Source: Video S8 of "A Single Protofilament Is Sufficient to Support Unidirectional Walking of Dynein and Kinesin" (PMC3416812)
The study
The authors use purified proteins, without cells, to ask how many protofilaments dynein and kinesin need as a track. They compare ordinary microtubules with zinc-induced tubulin sheets (zinc-sheets), in which adjacent protofilaments are antiparallel and face opposite sides, so that motor binding sites are expected to be exposed only along one edge.

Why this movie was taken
It is one of a set of gliding assays with microtubules or zinc-sheets, unfixed or glutaraldehyde-fixed (GA), on dynein- or kinesin-coated glass. Here the polymers are zinc-sheets (GA), made from porcine brain tubulin and fixed to limit depolymerization. The glass carries recombinant rat kinesin-1 dimers (RK430-Avi), tethered through biotinylated BSA and streptavidin, with 1 mM ATP. Gliding assays were imaged by dark-field microscopy: the polymers are bright, the motors are not labelled. Single panel. Yellow scale bar 2 µm. Playback is 40 times real speed; the frame interval is not stated and no clock is printed.

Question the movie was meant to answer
Do fixed zinc-sheets move on a kinesin-coated surface and, if so, along what kind of paths?

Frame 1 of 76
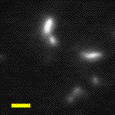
This is motility rebuilt from purified parts: kinesin-1 dimers, tethered to the glass through biotinylated BSA and streptavidin, are supplied with ATP and offered sheets of tubulin. On an ordinary microtubule, all protofilaments point the same way, so kinesin heads stepping toward the plus end push the polymer along with its minus end leading. In a zinc-sheet, neighbouring protofilaments are antiparallel and face opposite sides, so usable binding sites are expected along only one edge. The experiment therefore asks whether something close to a single protofilament is enough of a track. If motors pull only at an edge, the force would be off-centre and might turn the sheet as well as carry it; if opposing tracks were also engaged, the sheet might stall or reverse.

At the start, several short polymers lie on or near the motor surface, the brighter ones roughly 1 to 2.5 µm long and differently oriented, two of them touching end to side or overlapping. Dark-field scattering rises with the amount of tubulin, so the bright ones are probably wider or stacked sheets, and the faint ones thinner, smaller or slightly out of focus. One frame cannot show which are bound, moving or stuck, nor their polarity.

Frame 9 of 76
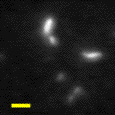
Kinesin is now carrying one of the sheets, and along a curve rather than a straight line. The smallest faint sheet passes about 1.5 µm below the bright one on the right, without overlapping it, and sweeps anticlockwise in this view, covering roughly 4 µm of arc with a radius near 2 µm. After a shorter first step it advances about half a micrometre per frame, without pausing or reversing, and its long axis swings round with its heading. Steady travel along its own axis argues against diffusion or flow, and suggests that motors engage tracks of one dominant polarity. The consistent turn fits off-centre pull along one edge, though a bend in the sheet, built in or fixed by glutaraldehyde, could also steer it round.

The other sheets, bright and faint, stay essentially in place. They may be stuck to the glass, or, if stacked, held by motors pulling on opposing tracks; their immobility alone cannot distinguish these. Fixation therefore does not abolish kinesin-driven movement, but only one sheet shows it so far.

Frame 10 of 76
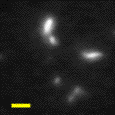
Kinesin keeps driving the small faint sheet forward. In this single interval it advances about half a micrometre, down and to the left, away from the bright sheet it has gone past. The step matches its earlier ones and continues the anticlockwise arc, so the motors are still engaged and show no sign of stalling or reversing. The sheet is so short that it appears as a nearly round spot, and its orientation is hard to read here; the turn now rests on its path more than on its long axis.

Continued travel by such a short polymer probably means that at least one motor holds it at nearly all times, since a fully released sheet would soon drift off by diffusion. One step cannot separate off-centre edge pulling from a fixed bend.

The two touching sheets, the bright sheet and the larger faint one keep their positions, so active motors nearby are still not moving them.

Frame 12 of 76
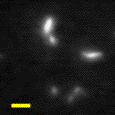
Kinesin keeps the small sheet gliding without a break, and its path is still bending the same way. It covers about 1.1 µm over the two intervals, in steps of roughly 0.5 to 0.6 µm, while its heading turns from down and left to almost straight down. That is still anticlockwise and roughly fits the earlier 2 µm radius, although two steps of a blurred spot give only a rough curvature. The sheet now looks slightly elongated close to its direction of travel, so it probably still rotates with its path rather than sliding sideways.

Such steady turning points to a lasting asymmetry, because random swivelling around a single tethered motor should bend the path either way. An off-centre pull along one exposed edge would supply it, as would a fixed bend in the sheet.

The larger faint sheet, which the mover is now passing, and the bright ones remain in place.

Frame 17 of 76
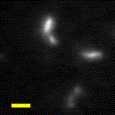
Kinesin carries the small sheet through about another quarter turn, swinging its heading from nearly straight down to roughly rightward, still anticlockwise. The sheet covers about 2.5 µm in steps of roughly 0.4 to 0.6 µm, implying a radius of about 1.5 to 2 µm, much as before. Its blurred long axis also tilts toward the new heading, strengthening the reading that it rotates as it advances. Motors must be exchanging along the way, so a turn that outlasts them probably belongs to the sheet itself: binding sites along one edge, or a fixed bend.

The mover has now reached the lower end of the larger faint sheet, and their images merge. The hooked outline there is probably the two sheets touching or overlapping rather than the larger one bending, since its upper end has not moved. No stall is evident on contact, but whether the mover passes or sticks is not yet clear. The bright sheets remain immobile.

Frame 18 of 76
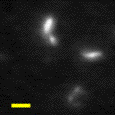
Kinesin carries the small sheet past the lower end of the larger faint one, so their contact or near contact neither captures nor stalls it. The mover now shows as a dim patch about half a micrometre further along and heading roughly rightward, a normal step on the same anticlockwise arc. A dark gap is opening between it and the larger sheet, which supports the earlier reading that the hook was two neighbouring polymers rather than one bending.

Keeping its pace and turn through the encounter suggests that surface motors still drive the small sheet and that any bond with its neighbour was weak. The larger sheet was not visibly dragged or turned, so it is probably held firmly to the glass. This passage does not separate edge pulling from a fixed bend. The bright sheets have not moved; their slight brightening is shared by the background, so it does not indicate added tubulin.

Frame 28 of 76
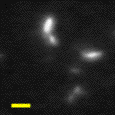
Kinesin carries the small sheet through about another half circle, so its path is closing into a loop rather than simply bending. Its heading swings from rightward, through straight up, to leftward, always anticlockwise. It covers about 5.5 µm at roughly 0.5 to 0.6 µm per frame, with a radius near 1.7 to 1.8 µm, essentially unchanged. Its long axis turns too, lying up and left, then nearly horizontal, as its heading does, so the sheet rotates once per orbit instead of sliding sideways.

So stable a curvature, while it must pass from one motor to the next, strengthens the case for an asymmetry built into the sheet: probably off-centre pull along one exposed edge, or a bend fixed by glutaraldehyde. The loop is centred near the upper end of the larger faint sheet, so an invisible tether is conceivable, but no link is visible. That sheet and the bright ones remain immobile.

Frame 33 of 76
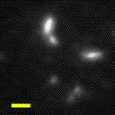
Kinesin has now turned the small sheet through roughly a full circle since it first headed down and left. It travels about 2.6 µm here, mostly in steps near half a micrometre, and its heading swings anticlockwise from leftward to down and left again. Its blurred long axis tilts with the heading through the middle of the interval, then becomes hard to read as the sheet looks rounder. It neither stalls nor reverses, which fits motors pulling on tracks of one dominant polarity.

The curve is slightly wider, with a radius near 2 µm, and the sheet moves from about 1.9 to 2.6 µm from the upper end of the larger faint sheet. That weakens the tether idea: a taut link there should hold the distance constant. A turning bias built into the sheet fits better, with thermal swivelling or motor exchange probably shifting the path, though edge pulling and a fixed bend remain unresolved. The other sheets stay immobile.

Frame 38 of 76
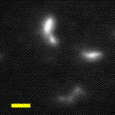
Kinesin swings the small sheet through another quarter turn and brings it back to the lower end of the larger faint sheet, where it made its first near contact at frame 17. Its heading goes anticlockwise from nearly straight down to roughly rightward over about 2.5 µm, in steps of roughly 0.4 to 0.6 µm, and its blurred long axis turns to nearly horizontal with it.

Returning about 21 frames later shows a repeating orbit, so the turning bias outlasts many motor exchanges and is probably built into the sheet. The curve is clearly tighter here, with a radius near 1.2 µm against about 2 µm in the previous stretch, and the distance to the larger sheet's upper end shrinks from about 2.7 to 1.9 µm. That further weakens the taut-tether idea and suggests some play in the steering, but leaves edge pulling and a fixed bend unresolved.

The images merge into a hook again, so passage or capture is not yet clear. The other sheets stay immobile.

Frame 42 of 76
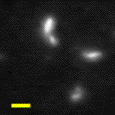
Kinesin no longer carries the small sheet freely past its neighbour: this second encounter has become a hold-up. The small sheet runs onto the lower end of the larger faint sheet within the first step. The brightest part of the merged pair then advances only about half a micrometre over the next three frames, against the usual half micrometre or so per frame. The first time round, it began to clear the larger sheet within one frame. The local brightening probably reflects overlapping tubulin scattering together rather than growth.

The small sheet has probably bound or jammed against the larger one while its motors keep pulling. The bright part creeps onward and tilts up and to the right, as an anticlockwise turn would predict. The pair also becomes more compact, with the lower end shifting inward while the upper end stays put. The larger sheet may therefore be pivoting, so my view that it is firmly held along its length is less secure, though overlap blurs the outlines. The bright sheets stay immobile.

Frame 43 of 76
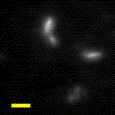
The tight overlap between the small sheet and its neighbour is loosening, so kinesin may be starting to pull them apart. The lower end of the merged pair reaches back outward, down and left, by roughly 0.4 µm, while the upper end stays near its old position. The compact bright patch gives way to a longer, tilted outline. The whole field is dimmer here, but this patch fades more than the other sheets, as expected if less tubulin overlaps; loss of focus could add to it.

The larger sheet has probably swung back toward its earlier orientation after being pushed or dragged, which supports a pivot near its upper end rather than attachment along its whole length. The small sheet has no separate image. The weak haze on the larger sheet's right flank is not it, since that haze has been there since the start; what little extra signal remains lies over the larger sheet's lower half, where the two overlapped one frame ago. Release is therefore possible but unproven. The bright sheets stay immobile.

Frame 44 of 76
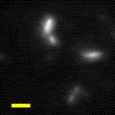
The larger faint sheet has sprung back to its resting shape, so kinesin's pull through the small sheet is no longer deforming it. It shows again as a straight, narrow rod, with its lower end back out where it lay before the jam and its upper end hardly moved. This supports a pivot about an upper attachment that relaxes once the load comes off.

The small sheet itself cannot be seen separately in this dim frame. The haze on the larger sheet's right flank has been there from the start and does not mark it. No patch stands clear on the wide arc of the first circuit, so the small sheet is probably still lying over its neighbour, although a brief rise out of focus cannot be excluded.

Far from this pair, a second, very faint sheet has come in at the right-hand edge above the bright right-hand sheet. It has been visible since the last frame and has moved leftward by about 0.4 µm, so the small sheet is probably not kinesin's only cargo.

The bright sheets stay in place; their brightening is shared by the background, so it is not added tubulin.

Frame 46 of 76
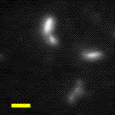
Kinesin is driving the small sheet again, but along its neighbour instead of out on the wide loop it followed the first time. Extra signal appears at the upper end of the larger faint sheet, and the merged outline then pushes out about half a micrometre beyond that end, nearly straight up, while the lower end stays put. A new tip appearing within two frames fits the small sheet sliding up across its neighbour better than tubulin growth, which fixed sheets should not show. It now lies about 1.4 to 1.5 µm from the jam at the lower end, a distance three normal steps would cover, so its motors have probably recovered their pace.

A turn from rightward to upward is still anticlockwise, but on the first circuit the sheet stayed more than a micrometre clear of this upper end. The hold-up has probably reoriented it or left the two loosely attached. Overlap hides the sheet's exact centre and whether it is still bound.

The second faint sheet keeps moving leftward, about 0.7 µm in two frames. The bright sheets remain immobile.

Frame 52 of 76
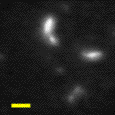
Kinesin has pulled the small sheet free of its neighbour and is driving it round again. The sheet leaves the larger faint sheet's upper end, a gap opens within two frames, and its heading swings anticlockwise from upward to leftward. It covers about 2.6 µm, in steps of roughly 0.3 to 0.5 µm, on a radius near 1.8 µm. Recovering almost its former pace and curvature after a jam fits a turning bias carried by the sheet itself, and it now curves about a displaced centre, which makes a tether there very unlikely.

The sheet has not come out unchanged. It scatters about a third less light than on the first circuit at the same place and heading, while the lower end of the larger sheet, where the jam occurred, is now about a fifth brighter than before, and the larger sheet's upper end is not. The pull has therefore probably torn off a piece of the small sheet and left it on its neighbour; a change in height or tilt of both sheets is the alternative.

The second faint sheet travels about 3 µm leftward and slightly upward at a similar average pace, almost straight, probably also kinesin-driven. Strong turning is therefore not shared by every sheet; width, edge or fixed shape may differ.

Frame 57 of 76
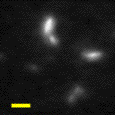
Kinesin keeps the small sheet gliding, but its anticlockwise orbit has broken down. It advances about 2.7 µm in steps of roughly 0.4 to 0.6 µm, without a stall. After first dipping slightly, its heading swings up and left: a gentle clockwise bend, flatter than the earlier loops. Its blurred long axis ends tilted the same way, so it still travels roughly along its length.

Propulsion has therefore continued while steering changed. A rigid bend should keep turning the sheet the same way unless it flips or tilts. Off-centre pulling seems more flexible, since a change in which motors hold the edge, or swivelling about one motor, could redirect so short a sheet. The piece apparently lost in the jam could also have altered which edge is exposed, but the sheet resumed its anticlockwise curve for several frames after it came free, so that loss alone does not explain the change. These are guesses, as motors and edges are unseen.

The second mover heads up and left out of view by frame 55. The larger faint sheet and the bright ones stay immobile.

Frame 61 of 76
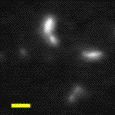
Kinesin keeps the small sheet moving at its usual pace, and its steering has now settled into a turn opposite to the original orbit. The sheet covers about 2 µm in steps of roughly 0.45 to 0.55 µm, while its heading swings from up and left to steeply upward. That continues the clockwise bend begun before frame 57, with a radius near 2.5 to 3 µm, gentler than the earlier loops. Its blurred long axis steepens at first, then becomes hard to read as the sheet looks rounder.

A bend kept over several steps is less like a single chance swivel. The sheet may have rolled over, which would reverse the turning of either a fixed bend or an off-centre edge pull, or the motors holding it may have changed; no flip is visible. Unchanged speed with altered curvature suggests that propulsion and steering can vary separately. The larger faint sheet and the bright ones stay immobile.

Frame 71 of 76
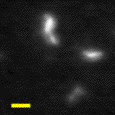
Kinesin has carried the small sheet on along its clockwise curve and into the upper end of the paired bright sheets. Its heading swings from nearly straight up to up and right, at a radius of about 3 µm. It advances about 4 µm by frame 69, at first in steps of 0.4 to 0.5 µm; the apparent lengthening near the pair is uncertain because their glow shifts the apparent centre. The new handedness has thus persisted over several micrometres of motor exchange, which makes chance swivelling about one motor unlikely. Probably the sheet rolled over or now engages motors along another edge, but neither is visible.

By frame 71 it has no separate image, and the upper bright sheet has gained a faint extension at its upper left tip. This is probably the small sheet overlapping or abutting it, since fixed tubulin should not grow. Passage or capture is unresolved, and the pair does not visibly shift.

The larger faint sheet stays in place, but between frames 68 and 69 its lower end drops back to the brightness it had before the jam, while its upper end does not change. The extra signal lasted some 20 frames and vanished in a single step, as a loosely held fragment of the small sheet would if it came off; a small tilt of that end is less likely but possible.

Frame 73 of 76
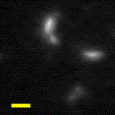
Kinesin is carrying the small sheet across the upper end of the bright pair, so this encounter now looks like a passage rather than a capture. The faint extension shifts from the upper left of the bright sheet's tip to directly over it, then to its upper right. That is roughly 1 to 1.2 µm in two intervals, close to the usual pace, although overlap hides the small sheet's true centre. The bright sheet keeps its position and tilt, so its own tip is not swinging.

The heading has turned from up and right to roughly rightward, continuing the clockwise curve. Motors therefore seem to keep both grip and steering through the crossing, unlike the hold-up at the larger faint sheet. Contact angle or height above the glass may decide whether two sheets jam, but this is a guess. No dark gap has opened yet, so release is not proven. All the sheets dim together in the last frame, so tubulin is not being lost.

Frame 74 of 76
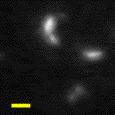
Kinesin has carried the small sheet out past the upper end of the bright pair, which strengthens the reading of a passage over capture. The sheet now shows as a dim patch to the right of the upper bright sheet's tip, about 0.6 to 0.7 µm beyond where its extension lay one frame earlier. Overlap made that earlier position uncertain, so the step is compatible with the usual pace.

Its heading is now rightward and perhaps slightly downward, so the clockwise turn continues through the encounter. Motors ahead of the bright sheet have probably taken hold before those behind let go, preserving both grip and steering. A weak glow still joins the patch to the bright tip; it could be the sheet's own trailing end or blurred scatter, so complete separation is not yet shown.

The bright pair is not visibly dragged or turned, which fits firm attachment to the glass and little or no bonding to the passing sheet.

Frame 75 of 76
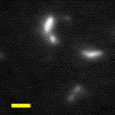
Kinesin has now pulled the small sheet clear of the bright pair, so this second type of encounter was a passage and not a capture. A darker gap separates the sheet from the upper bright sheet's tip, with only weak haze between them, and its dim centre lies about half a micrometre further on. The glow joining them in the last frame was therefore probably blurred scatter or the sheet's trailing end, not a lasting bond.

The heading is rightward and slightly downward, so the clockwise turn seems to survive the crossing, although one step of so faint a patch gives only a rough direction. Recovering the usual pace at once suggests that motors held the sheet throughout. The reversed steering thus outlasts both motor exchange and contact, which fits a roll or a change of engaged edge, still unseen.

The bright pair stays in place. Its members look more distinct in this sharper frame, which supports two touching sheets over one bent sheet.

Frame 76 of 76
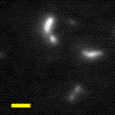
Kinesin carries the small sheet on into open surface beyond the bright pair, still turning clockwise. The sheet advances about 0.6 µm, its usual step, and its heading swings from slightly below rightward to clearly down and right. Its blurred long axis now tilts the same way, so it rotates with its path rather than sliding sideways. This firms up the last note: the reversed steering survived the crossing, and the widening gap rules out capture.

The movie's answer is that glutaraldehyde-fixed zinc-sheets can glide on kinesin, but only two clearly do so here, one circling and one almost straight, while the bright and larger faint sheets stay put. Steady speed and no reversal fit tracks of one dominant polarity. Curved paths fit off-centre pull along an exposed edge, probably with a roll or change of engaged edge behind the switch in handedness, but edges and motors are unseen, and a fixed bend that flipped remains possible.

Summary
Surface-tethered kinesin-1 dimers, powered by ATP, pull on tubulin sheets whose binding sites are expected along only one edge. The frame interval is not given, so times are frame numbers. Except for one hold-up, kinesin carries one short, faint sheet at roughly 0.5 µm per frame, without reversing. The sheet first circles anticlockwise on a radius of about 1.2–2.2 µm, passing the larger faint sheet at frames 17–18 and closing its loop by about frame 33. On its second approach it jams there (frames 39–43), slides up along its neighbour and is clear by frame 48, about a third dimmer, having probably left a piece of itself behind. It resumes its anticlockwise curve, then its steering flattens and turns clockwise (from about frames 53–57), with a radius near 3 µm, and this survives a passage across the bright pair (frames 71–75). A second, very faint sheet enters at about frame 43 and travels nearly straight until it leaves by frame 55. The bright sheets never move; the larger faint one only seems to pivot briefly. Propulsion is thus steadier than steering.

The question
Yes: fixed zinc-sheets can move on kinesin, and the path can be strongly curved. Frames 9–33 show a full anticlockwise circuit, frames 57–76 a clockwise curve, and frames 43–54 a nearly straight second mover. Movement along the sheet's own axis, together with turning, argues against drift.

The movie answers clearly that fixed sheets can glide, but only partly what paths are typical: two sheets clearly moved, one left view early, and most stayed put. In the companion kinesin movie, an unfixed zinc-sheet also circles anticlockwise, on a radius of about 1.4–1.8 µm, so glutaraldehyde is not needed for the turn. Curvature fits off-centre pulling along one edge, but does not prove it: that unfixed sheet looks bent along its path, and microtubule fragments made of protofilament bundles also follow highly curved paths on kinesin (PMC5175155). Without a no-ATP control here, kinesin drive is a strong inference.

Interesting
1. Turning reversed without a visible stall (frames 52–61). The sheet may have rolled over or engaged another edge. The reversal is clear, its cause a guess. Marking one face or edge and tracking it during gliding would test this.

2. The jam seems to have torn the sheet (frames 39–69). The mover came out about a third dimmer at a matching place and heading, and the neighbour's lower end became about a fifth brighter, then returned to its old level in one step at frame 69. A fragment left behind and later lost fits best; height or tilt changes remain possible. The anticlockwise curve resumed first, so the loss alone does not explain the later reversal. Two-colour sheets would show whether tubulin is exchanged.

3. Encounters ended differently. The mover passed its neighbour at frames 17–18, jammed there at 39–43, and crossed the bright pair at 71–75. Contact angle, height or weak bonding may decide. Many collisions scored by angle, with height-sensitive imaging and varied salt, would help.

4. Only small, faint sheets glided. Larger or stacked sheets may expose opposing tracks, or simply stick to the glass. With two movers, the link to size is weak. Electron microscopy of the same sheets, checks for sticking without kinesin, and polarity-marked sheets would separate these.

